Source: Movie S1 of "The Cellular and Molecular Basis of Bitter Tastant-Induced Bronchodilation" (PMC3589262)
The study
The authors use smooth muscle cells freshly isolated from the trachea and main bronchi of C57BL/6 mice, together with airway rings, and test how bitter substances act on intracellular calcium and on contraction.

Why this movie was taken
It records calcium and cell shape together in one isolated cell exposed to methacholine (Mch, 100 µM, a bronchoconstrictor) and the bitter tastant chloroquine (chloro, 1 mM). In this type of experiment drugs are puffed locally onto the cell. The cell is loaded with the calcium dye fluo-3 (grey, brighter when calcium rises). Single panel, wide-field; raw fluorescence intensity is shown, so changes in cell thickness can also affect brightness. The white bars mark when each drug is applied, read against the red timeline below, where a white tick moves left to right: Mch starts early and continues to the end; chloro is a shorter application during Mch. 200 frames; the methods give 1 image per second for whole-cell calcium, but no clock is printed. No scale bar.

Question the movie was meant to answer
Do the cell's calcium signal and length change during each drug application, and how do they relate in time?

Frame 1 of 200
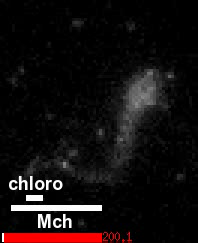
This is a single airway smooth muscle cell, at rest and elongated, with low cytosolic calcium. Its thick body tapers into a long, curved process, the relaxed shape expected of a freshly isolated contractile cell, and no drug has reached it yet: the tick sits before the Mch bar. Fluo-3 is dim along the process and stronger in the body, but the body is probably also thicker and contains the nucleus, so this gradient need not mean higher calcium there.

From other work, methacholine acts on muscarinic receptors: M3, through Gq and phospholipase C, makes IP3, which releases calcium from the sarcoplasmic reticulum, while depolarization and store depletion can let calcium in through L-type and other channels. Calcium–calmodulin then activates myosin light chain kinase, phosphorylated myosin pulls on actin, and the cell shortens. Pumps and myosin phosphatase reverse this, though agonists can also raise calcium sensitivity, so force and calcium need not track exactly.

Chloroquine, an agonist of some bitter receptors (TAS2Rs), will arrive while methacholine continues. The test is whether it raises calcium further or lowers it, and whether length follows, lags or stays fixed. Shortening also thickens the cell, so brightness and shape must be read together.

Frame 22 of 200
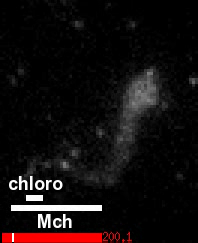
The cell stays at rest through the baseline and has not clearly responded to methacholine, although by the timeline the drug has been on for only about five frames (roughly 5 s at the stated imaging rate). Fluo-3 in the body and process only flickers from frame to frame, with no sustained rise or travelling wave. The long process keeps its curve and reach, so there is no measurable shortening. The slightly broader look of the process in the latest frame is too small to count as contraction.

The steady baseline matters: calcium was not drifting or oscillating at this sampling before the drug, so a later rise can be more confidently linked to methacholine. The quiet first seconds probably reflect the time for the puffed drug to reach the receptors and for Gq and phospholipase C to build enough IP3 to open store channels. A small calcium rise hidden in the noise remains possible. Chloroquine has not yet been applied.

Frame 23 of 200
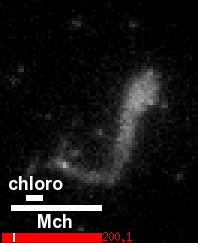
The cell now begins its calcium response to methacholine, about six frames (roughly 6 s) after the drug came on, and the response is led by the far end of its process. Within one frame fluo-3 there rises to about 2.5 times its resting level, so the faint, curved part becomes a continuous band; the middle of the process reaches about 1.8 times and the body only about 1.3 times. The cell keeps its length and curve, so thickening is an unlikely cause, and nearby specks do not brighten with it, which argues against a change in illumination.

This smooth gradient along the cell suggests a calcium rise that starts far from the nucleus and is spreading toward the body, although the puffed drug might simply have reached the process first. The likely source is IP3-triggered release from the sarcoplasmic reticulum, perhaps with calcium entry, but the dye cannot separate them. Contraction has not visibly begun, as expected if myosin must first be phosphorylated. One frame is thin evidence: the rise needs to persist to be secure.

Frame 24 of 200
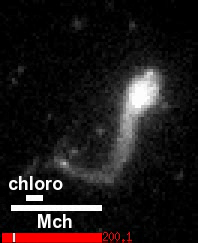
The cell's methacholine response is now secure, and it completes itself by surging in the body: within one frame (about 1 s) fluo-3 there climbs from moderate to saturating. The adjoining part of the process brightens clearly too, while the far part hardly changes because it had already reached its high level. Each region now stands at roughly 2 to 2.6 times its resting fluorescence. The cell's outline, curve and reach stay the same, so thickening cannot explain the jump, and contraction has not visibly begun.

Calcium has therefore risen in sequence, far process first and body last, within about 2 s. A travelling, regenerative release fits, with calcium and IP3 together opening store channels in turn; agonist waves in vascular smooth muscle work this way (PMC3567057). Uneven arrival of the puff could give the same order. The body looks far brighter mainly because it was brighter at rest, being thicker or holding more dye, so it need not have released more calcium; its clipped core also hides the true peak. Chloroquine has still not been applied, so this rise belongs to methacholine alone.

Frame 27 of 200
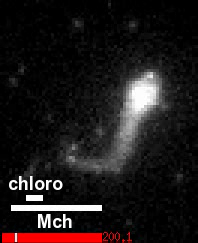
The cell has begun to contract to methacholine, about 1–2 s after the calcium surge in its body. The bend of the process and its far tip draw steadily toward the body, more with each frame, and the opposite end of the body also edges inward. Nearby specks on the dish stay put, so this is shortening rather than drift. The process keeps its curve, suggesting that it is only loosely attached and is being reeled in.

Fluo-3 stays high: the body remains clipped, with a slightly larger core, while the process stays much dimmer and nearly steady. Calcium therefore led length, and the brief lag fits the time calmodulin and myosin light chain kinase need to phosphorylate myosin before crossbridges pull. From here, shortening can thicken the cell, so the larger bright core need not mean more calcium. Chloroquine has not yet been applied, so this contraction belongs to methacholine alone.

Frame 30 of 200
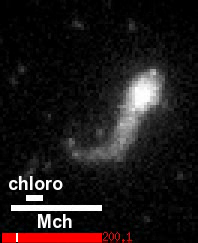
The cell keeps shortening under methacholine, now about 12 s into the exposure and already roughly a fifth shorter than at rest along its curve. The process does most of it: its bend and its tip draw toward the body by similar amounts and its curve opens a little, while stationary specks rule out drift of the field. The body's free end no longer edges inward as it did before, and instead shifts slightly outward. Active tension is therefore probably also swinging or sliding a weakly anchored cell, so movement of one end alone would misstate the shortening.

Calcium remains high in the body but has passed its peak: the clipped core has lost about a third of its area in three frames, although shortening should thicken and brighten it. Store release is probably waning while pumps clear calcium. The process near the body becomes somewhat brighter and broader, which could be packing of the shortening cytoplasm as much as more calcium. Sustained calcium, and myosin already phosphorylated, would both keep crossbridges cycling. Chloroquine is still some 18 frames away, so its test will begin on a cell that is already contracting.

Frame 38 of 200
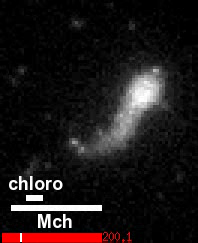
The cell keeps shortening under methacholine, now about 20 s into the exposure, but at a slowing pace; it is close to 30% shorter than at rest along its curve. It does this mainly by taking up the curve of its process: the bend sweeps inward until its edge reaches a stationary speck that had lain clear of it. The tip is still being drawn in as well, covering about a third of its whole inward travel during this interval, with most of that early on, while the body holds its place. The tip is therefore not firmly anchored, though drag or weak grip on the dish probably helps active tension pull the arc toward a straight line.

Calcium in the body keeps easing from its peak: the clipped core shrinks to about a third of its size at frame 30 and breaks up, although fluo-3 stays far above rest. Shortening should thicken the cell and brighten it, so a real fall is plausible, perhaps as store release wanes and pumps remove calcium; bleaching or a focus shift could contribute. The process near the body stays bright and broadens, consistent with packing. This decline precedes chloroquine by about 10 frames, so it cannot be credited to it.

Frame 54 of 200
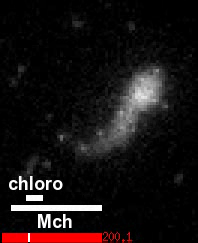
The cell's calcium falls soon after chloroquine arrives, although methacholine continues. Before that, length had levelled off by about frame 42, while fluo-3 in the body went on easing, ever more slowly, to about a tenth below its early level, as if the first release had given way to a lower, nearly steady plateau. By the timeline chloroquine starts near frame 48; the cell still holds this plateau at frame 52, but by frame 54 body and process have together lost nearly half of their remaining rise.

This drop is far steeper than the earlier easing, and the outline barely changes, so thinning is an unlikely cause; a focus shift or dye quenching by chloroquine is possible. If calcium is truly falling, chloroquine probably reduces calcium entry or store release while pumps keep clearing calcium. In other mouse airway muscle cells 1 mM chloroquine abolished the acetylcholine calcium plateau even with L-type channels blocked (PMC4081631), so more than one entry route may be involved.

The cell has not clearly relengthened. An outermost bright point jumps outward at frame 52, one frame before the dimming, but the inner tip granule and the bend stay put; flow from the puff may have pushed a loose tip strand or debris. A lag is expected, since myosin must be dephosphorylated before the cell relaxes.

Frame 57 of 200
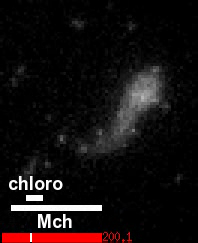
The cell keeps lowering its calcium under chloroquine, now about 9 s into the application, even though methacholine is still present. Fluo-3 dims in the body and process together over about 3 s, with the larger losses early and little change in the last second. No part of the cell visibly leads, which suggests that calcium supply has been reduced cell-wide while pumps in the plasma membrane and sarcoplasmic reticulum keep clearing it. Whether entry or store release has been cut cannot be told from this signal.

The points at the process tip stay compact and in place, making a focus shift less likely, though dye quenching remains possible.

The cell has not relengthened: its bend, tip and body hold their contracted positions. Calcium is therefore falling ahead of length, probably because myosin is still phosphorylated or slowly detaching crossbridges hold the shape. An isolated cell also has little outside load to stretch it back.

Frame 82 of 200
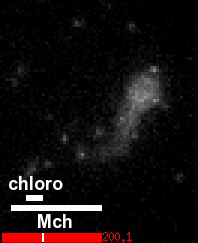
The cell relaxes partly under chloroquine despite continuing methacholine, with length following the fall in calcium. Fluo-3 slides the rest of the way to about its level before methacholine by around frame 70, then stays flat with no rebound. The cell is still shorter and thicker than at rest, and light summed over the whole cell also returns to about its starting value, so chloroquine appears to cancel essentially all of the methacholine rise; some dye quenching or bleaching could contribute.

Relengthening begins within a few seconds of frame 57. Bright granules along the process and its tip move away from the body in small steps and the bend swings outward, while the body's far end and neighbouring specks stay put, so this is not drift. The movement slows after about frame 74, when only about a fifth of the lost length has been regained. Mid-process and tip move by similar amounts, so much of the lengthening probably occurs nearer the body.

Lower calcium probably reduces myosin light chain kinase activity, letting phosphatase dephosphorylate myosin and bridges detach; elastic recoil then reopens the curve, but an isolated cell has little load to stretch it fully. The chloroquine bar ends at about this frame, and the outer bright point displaced when the drug arrived now starts to swing back, as if its flow has stopped.

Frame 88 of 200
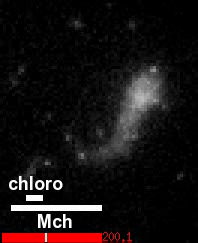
The cell's calcium starts to climb again about 4–6 s after chloroquine ends, with methacholine still present. Fluo-3 is nearly flat until about frame 85, edges up over the next two frames, then rises more clearly by frame 88 in both the body and the process, though it stays well below the methacholine plateau. Neighbouring specks do not brighten in step, so a change in illumination is unlikely.

The reversal means that bleaching or dye loss cannot explain most of the earlier fall. It suggests that chloroquine suppressed a methacholine drive that is still running: as the drug washes away, calcium entry or store release probably resumes and outpaces the pumps. Relief of dye quenching could also brighten the cell, but the relengthening under chloroquine favours a real calcium change.

The cell has not visibly shortened again, since the tip granule and bend hold their places, so thickening is an unlikely cause. Calcium again appears to lead length, but only renewed shortening would confirm this.

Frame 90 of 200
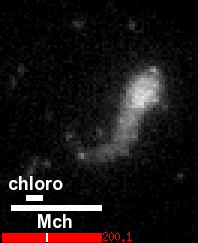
The cell keeps rebuilding its calcium about 8 s after chloroquine ends, with methacholine still present, which makes the reversal secure. Fluo-3 climbs in both frames since the last note, and by now the body has regained about three quarters of what it lost, while neighbouring specks do not brighten with it. The core gains most in absolute brightness, but body and process rise in nearly the same proportion. The body is still below the clipped plateau it reached under methacholine alone.

This recovery differs from the first response in two ways: it takes about 4–5 s rather than 1–2 s, and it proceeds in step along the whole cell instead of starting at the far process. A regenerative burst of store release is therefore less likely here; the pace is probably set by chloroquine washing away and letting calcium entry or release gradually outpace the pumps again.

The cell has still not measurably shortened: the tip granule and bend hold their places. Calcium is again rising ahead of length, perhaps because myosin must first be rephosphorylated.

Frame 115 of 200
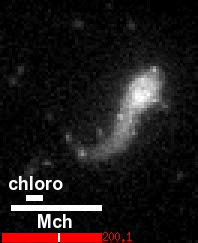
The cell begins to contract again under methacholine, with calcium still high after chloroquine's removal. The bend draws inward, mostly by about frame 103, and a granule on its outer side shifts toward the body. The tip granule edges the same way by much less, while the body's far end and neighbouring specks stay put. As in the first contraction, the process mainly takes up its curve, so the tip probably still has some grip.

Fluo-3 rises slowly in the body's core, which nears saturation by frames 111–115, and more modestly along the process. Further brightening could partly be packing of shortening cytoplasm, but the rise before frame 90 came without shortening, so calcium again led length. Renewed calcium entry or store release probably reactivates myosin light chain kinase and crossbridge cycling.

Both effects of chloroquine therefore reverse at least partly, arguing against lasting damage. The weaker, slower shortening may reflect a smaller calcium drive, residual drug, or a cell that had only partly relengthened.

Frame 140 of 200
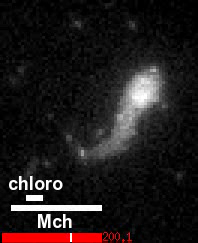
The cell settles into a sustained second response to methacholine, with calcium high and length nearly constant from about 35 to 60 s after chloroquine ends. Fluo-3 in the body's core flickers around near-saturation, with at most a slight gain, and the process stays moderately bright. No drop or sustained oscillation appears, though clipping would hide small changes in the core.

The tip and mid-process granules hold their places, and the outer edge of the bend creeps inward by a pixel or so at most. The renewed contraction was therefore largely complete by about frame 115. Calcium supply and clearance are probably back in balance, with enough phosphorylated or slowly cycling crossbridges to hold the shape against tip adhesion and internal stiffness.

The persistence matters: with methacholine still present, the cell shows no lingering suppression strong enough to pull calcium down again, as expected if chloroquine's effect largely washes out. Raw, partly clipped fluorescence cannot show whether recovery is complete.

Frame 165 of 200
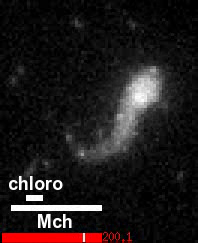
The cell holds its second methacholine response without a clear change, from about 58 to 83 s after chloroquine ended. Fluo-3 in the body's core flickers near saturation, dimming and recovering between samples. The core and process look slightly dimmer at the end, but by too little to separate a real decline from flicker or bleaching. The tip granule, bend and body keep their places, so the cell neither relengthens nor measurably shortens further.

This longer plateau strengthens the case that chloroquine's suppression needs the drug to be present, since no delayed second fall appears. It also shows that methacholine alone does not bring calcium down over this period, so receptor desensitization is an unlikely cause of the quick fall under chloroquine. Calcium entry, probably with store recycling, must be roughly balancing the pumps. In other smooth muscles, slowly cycling crossbridges can hold a shortened state cheaply; that may apply here, but this movie measures neither force nor myosin phosphorylation.

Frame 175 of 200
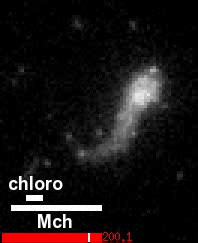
The cell keeps holding its second methacholine response, now about 93 s after chloroquine ended, with no secure change in calcium or length. Fluo-3 in the body's core flickers, brightening around frame 172, and both body and process look slightly dimmer at frame 175. The background also darkens in that frame, so this single step is weak evidence for falling calcium. Slow bleaching, or a small real decline as calcium supply wanes, remains possible. The tip granule, the bend and the body's far end keep their places, so the cell neither relaxes nor shortens further.

The body stays far above its resting level, so calcium entry or store recycling is probably still offsetting the pumps, and enough crossbridges remain engaged to hold the shape. With little load to stretch an isolated cell back, however, unchanged length alone cannot show that active force is undiminished.

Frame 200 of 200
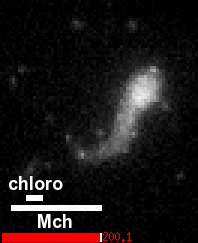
The cell holds its second methacholine response to the end of the recording, about 118 s after chloroquine ended, with length unchanged and calcium high but slowly easing. The dip at frame 175 is undone in the next frame, yet fluo-3 in the body drifts down to about 7% below its level at frames 116–140, with a similar slight loss along the process. Neighbouring specks keep their brightness and the tip granule, bend and body's far end keep their places to within about a pixel, so neither lamp drift nor thinning readily explains this. Bleaching of the dye, or a slow loss of calcium supply under prolonged methacholine, would. Engaged crossbridges, and the lack of an outside load, keep the cell short.

Across the movie, length followed calcium at each transition: methacholine raised calcium and then shortened the cell, chloroquine lowered calcium and then partly relengthened it, and chloroquine's removal reversed both, with weaker shortening. This fits chloroquine interrupting the calcium drive to contraction, though lower calcium sensitivity could also contribute. One cell and raw, partly clipped fluorescence cannot show whether entry or store release was blocked, or whether bitter receptors were involved.

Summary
This airway smooth muscle cell shortens when calcium activates myosin and lengthens when calcium supply falls. Times assume one frame per second. The cell rests until methacholine arrives at about 17 s. Calcium rises at 22–23 s, first in the far process, and reaches the body one frame later, probably through IP3-driven store release. It then eases slowly to a lower plateau. Shortening is visible by 27 s: the process draws in and its bend moves toward the body, leaving the cell nearly 30% shorter along its curve by about 40 s.

Chloroquine then arrives with methacholine still present. Fluo-3 falls throughout the cell, steeply from 53 to 57 s while the cell stays short, and is back near its resting level by about 70 s. Relengthening follows, mostly by 74 s, but regains only about a fifth of the lost length, probably as myosin is dephosphorylated and elastic elements recoil. Chloroquine ends near 82 s; calcium climbs again from about 86–88 s, and weaker shortening follows, mostly by about 105 s. Length then holds to the end while fluo-3 stays high, sagging by about 7% late on, through bleaching or slowly waning supply.

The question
Yes. Calcium and length both change, and calcium leads at each transition. Methacholine raises calcium (frames 23–24), then shortens the cell (by 27). Chloroquine lowers calcium (53–57, to near rest by 70), then partly relengthens it (after 57, to 82). After chloroquine ends, calcium recovers (86–90) before renewed shortening (after 90, mostly by 105).

The movie answers clearly for direction, order and reversibility in this cell, but only partly for amounts. Clipping hides the calcium peak, thickness affects brightness, dye quenching is not excluded, and the curved, partly attached process makes length changes approximate. Order suggests but does not prove cause, and cannot identify the calcium source or a bitter receptor. In other mouse airway muscle, chloroquine acted on calcium entry and its effect washed out (PMC4081631), which is compatible with what is seen here.

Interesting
First, length and calcium do not match one-to-one. Under chloroquine calcium returns almost to rest, yet most of the shortening remains; and at frame 57, with calcium already low, both the bend and the tip granule lie closer to the body than at frame 200, when calcium is high. Relaxation delay and the lack of a stretching load explain much of this; weaker later contraction could reflect reduced calcium sensitivity or tip grip. Fairly sure of the mismatch, unsure of the cause. Test: ratiometric calcium with cell force, and myosin phosphorylation in airway rings.

Second, the first calcium rise is complete in 1–2 s, whereas recovery after chloroquine takes about 4–5 s for its main part and continues creeping up for some 20 s. The first may be regenerative store release and recovery calcium entry, but slow drug washout could explain it. Sure of the kinetics, unsure of the cause. Test: calcium-free solution, L-type blockers, store depletion and fast perfusion.

Third, the first rise runs along the cell: at frame 23 the far process is already at its plateau, the middle about half way and the body about a fifth. The fall under chloroquine and the later recovery occur in step everywhere. This suggests a wave started by local store release at the far end, though the puff may have reached that end first. In cultured vascular cells, store-release waves usually start near the nucleus instead (PMC3567057). Fairly sure of the order, unsure of the cause. Test: faster confocal imaging with puffs at either end.

